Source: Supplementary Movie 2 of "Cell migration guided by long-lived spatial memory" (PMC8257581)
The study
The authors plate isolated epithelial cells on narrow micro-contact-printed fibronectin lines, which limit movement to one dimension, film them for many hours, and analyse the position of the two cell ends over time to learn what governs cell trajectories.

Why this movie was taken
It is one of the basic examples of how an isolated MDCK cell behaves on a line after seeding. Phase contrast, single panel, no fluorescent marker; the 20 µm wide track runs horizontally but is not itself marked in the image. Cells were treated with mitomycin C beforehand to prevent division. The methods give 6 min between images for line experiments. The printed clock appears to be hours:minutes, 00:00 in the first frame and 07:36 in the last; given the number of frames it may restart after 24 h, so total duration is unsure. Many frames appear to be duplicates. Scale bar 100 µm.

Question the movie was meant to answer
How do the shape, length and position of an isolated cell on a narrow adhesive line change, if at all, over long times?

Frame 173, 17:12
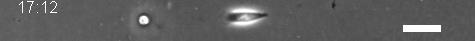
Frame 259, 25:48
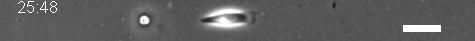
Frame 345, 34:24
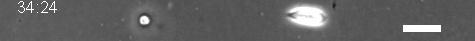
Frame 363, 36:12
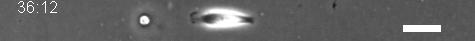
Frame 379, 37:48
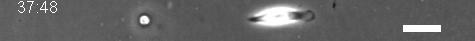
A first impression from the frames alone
The shuttling cell turns just beyond its own previous limit, so its territory ratchets outward as if the track kept a memory of visits. Seen: most far-side turns from about 17 h to 44 h, and most near-side turns from about 25 h, carry the leading end slightly past the previous limit (roughly 5-20 µm, bar taken as 50 µm). Round trips lengthen while running speed stays near 1-2 µm/min, so extra distance explains much of the longer cycle. A fixed-period polarity clock does not predict this. Inference: the cell runs freely over ground it has already touched and loses front polarity soon after leaving it, so its own path would act as a long-lived external memory. Deposited matrix or modified fibronectin is a candidate. The main alternative is a cell-intrinsic oscillator whose amplitude grows as the cell enlarges.

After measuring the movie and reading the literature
Cell turns at edge of its own footprint
A lone kidney cell shuttling on a narrow sticky line for days mostly turns back a few micrometres past the farthest point it had reached before, and this is the central, experimentally tested result of the paper the movie comes from.

The movie shows one MDCK cell shuttling for about 67 h along an adhesive line. Tracking both ends confirms the first reader. Between about 17 and 61 h, 21 of 25 turns carry the leading end past the earlier limit on that side and 24 of 25 fall within 20 µm of it; the median overshoot is 5-7 µm depending on filtering. Speed stays near 1 µm/min, so longer cycles are longer journeys. The bar is indeed 50 µm.

Several results limit the claim. From 2.5 to 15 h none of 30 turns passes the old limit by more than two pixels. The cell once turned in mid-territory at 45.6 h, and again after its final break-out. The shuttling cell of movie 3 turned at nearly fixed places for 10 h: 12 turns after the first within -2.3 to +2.9 µm of the old limit. So returning to the same boundary recurs, but steady outward steps were not seen in the one other cell I could test.

Is the limit a place, or an inner programme? This movie cannot settle it. The previous limit predicts turn position far better than cell length, but not significantly better than a smooth curve in time: 6.2 against 7.8 µm, with a bootstrap range including zero, and it is closer in only 8 of 24 turns. One event favours a place: after an aborted run the cell turned again at its old far limit having moved only 51 µm. Growth alone is not enough, since the static cell of movie 1 lengthens similarly.

The decisive evidence is the authors'. On a track conditioned by earlier cells, the movie 5 cell makes runs of about 490 and 1,280 µm, and the paper shows the same shift over hundreds of trajectories, with laminin and fibronectin deposited. The responsible molecule is unknown: depleting cell-made fibronectin did not stop oscillations.

The source paper states the finding: cells reverse at the edge, 'incrementally extending the visited domain by overshooting the edge'. What appears to be this trajectory is in Fig. 1, Fig. 3a and Supp. Figs 2 and 7. The early plateau is plotted too (Fig. 1g). The experiment the reader proposed is Fig. 2. The later paper PMC10431708 extends trail memory to other cells' tracks and cites this work. The observation is real and the reading is the paper's main result; nothing of substance is left as new.

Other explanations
1) Intrinsic oscillator whose amplitude grows smoothly with time: not excluded by this movie; about 6% as sole cause, because conditioned tracks change the behaviour. Its specific form, amplitude set by cell length, is a poor fit (28 µm error); the static cell lengthens similarly (median 43 to 103 px, against 30 to 92 px here) without shuttling, and Supp. Fig. 1 shows the same.
2) Fixed-period clock, about 1%: run time varies eight-fold (0.6-4.8 h) with run length.
3) Fixed obstacles or track defects, about 2%: against it, both limits move outward here and the cell finally crosses the left body. For it, the movie 3 cell turns at nearly fixed places for 10 h, which a fixed boundary would also give, although that cell later passes them.
4) Tracking, drift or scale artefact, under 1%: result survives without filtering; the bar error changes units only.
5) 'Ever touched' versus graded occupancy: of the turns detected in 2.5-15 h most have fronts on ground already occupied 0.6-2.6 h, some on 0 h; they lie 9-22 µm beyond the zone occupied at least 5 h where that zone exists. This favours graded memory, but ordinary turns after 27 h lie about 14-64 µm beyond that zone, so a single 5 h cutoff also fails. The occupancy values used the filtered track.

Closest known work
PMC8257581, source paper (opened): apparently the same cell, same observation, same explanation, and the experiment the reader proposed already done; it differs in many cells and in not printing, in what I read, a turn-by-turn comparison of predictors. PMC9899275 (opened in passages): random-walk theory citing the source for self-attracting cell trajectories. PMC10431708 (opened in passages): fibroblast tracks as spatial memory read by cancer cells; cites the source; another cell's trail rather than the cell's own. Left as new: nothing of substance.

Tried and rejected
Rejected: cell length, fixed period, repeated run length, drift. Not rejected by this movie: quadratic growth with time. First background model left stripes, replaced. Filtering undercounted early turns, redone. The numerical track of the conditioned cell jumped to debris late on; its run lengths are read from the clean kymograph instead (turns near x = 600 and 975 px, exit at x = 0). A script error stopped the first movie 3 measurement; rerun in a check. Single 5 h occupancy cutoff rejected.

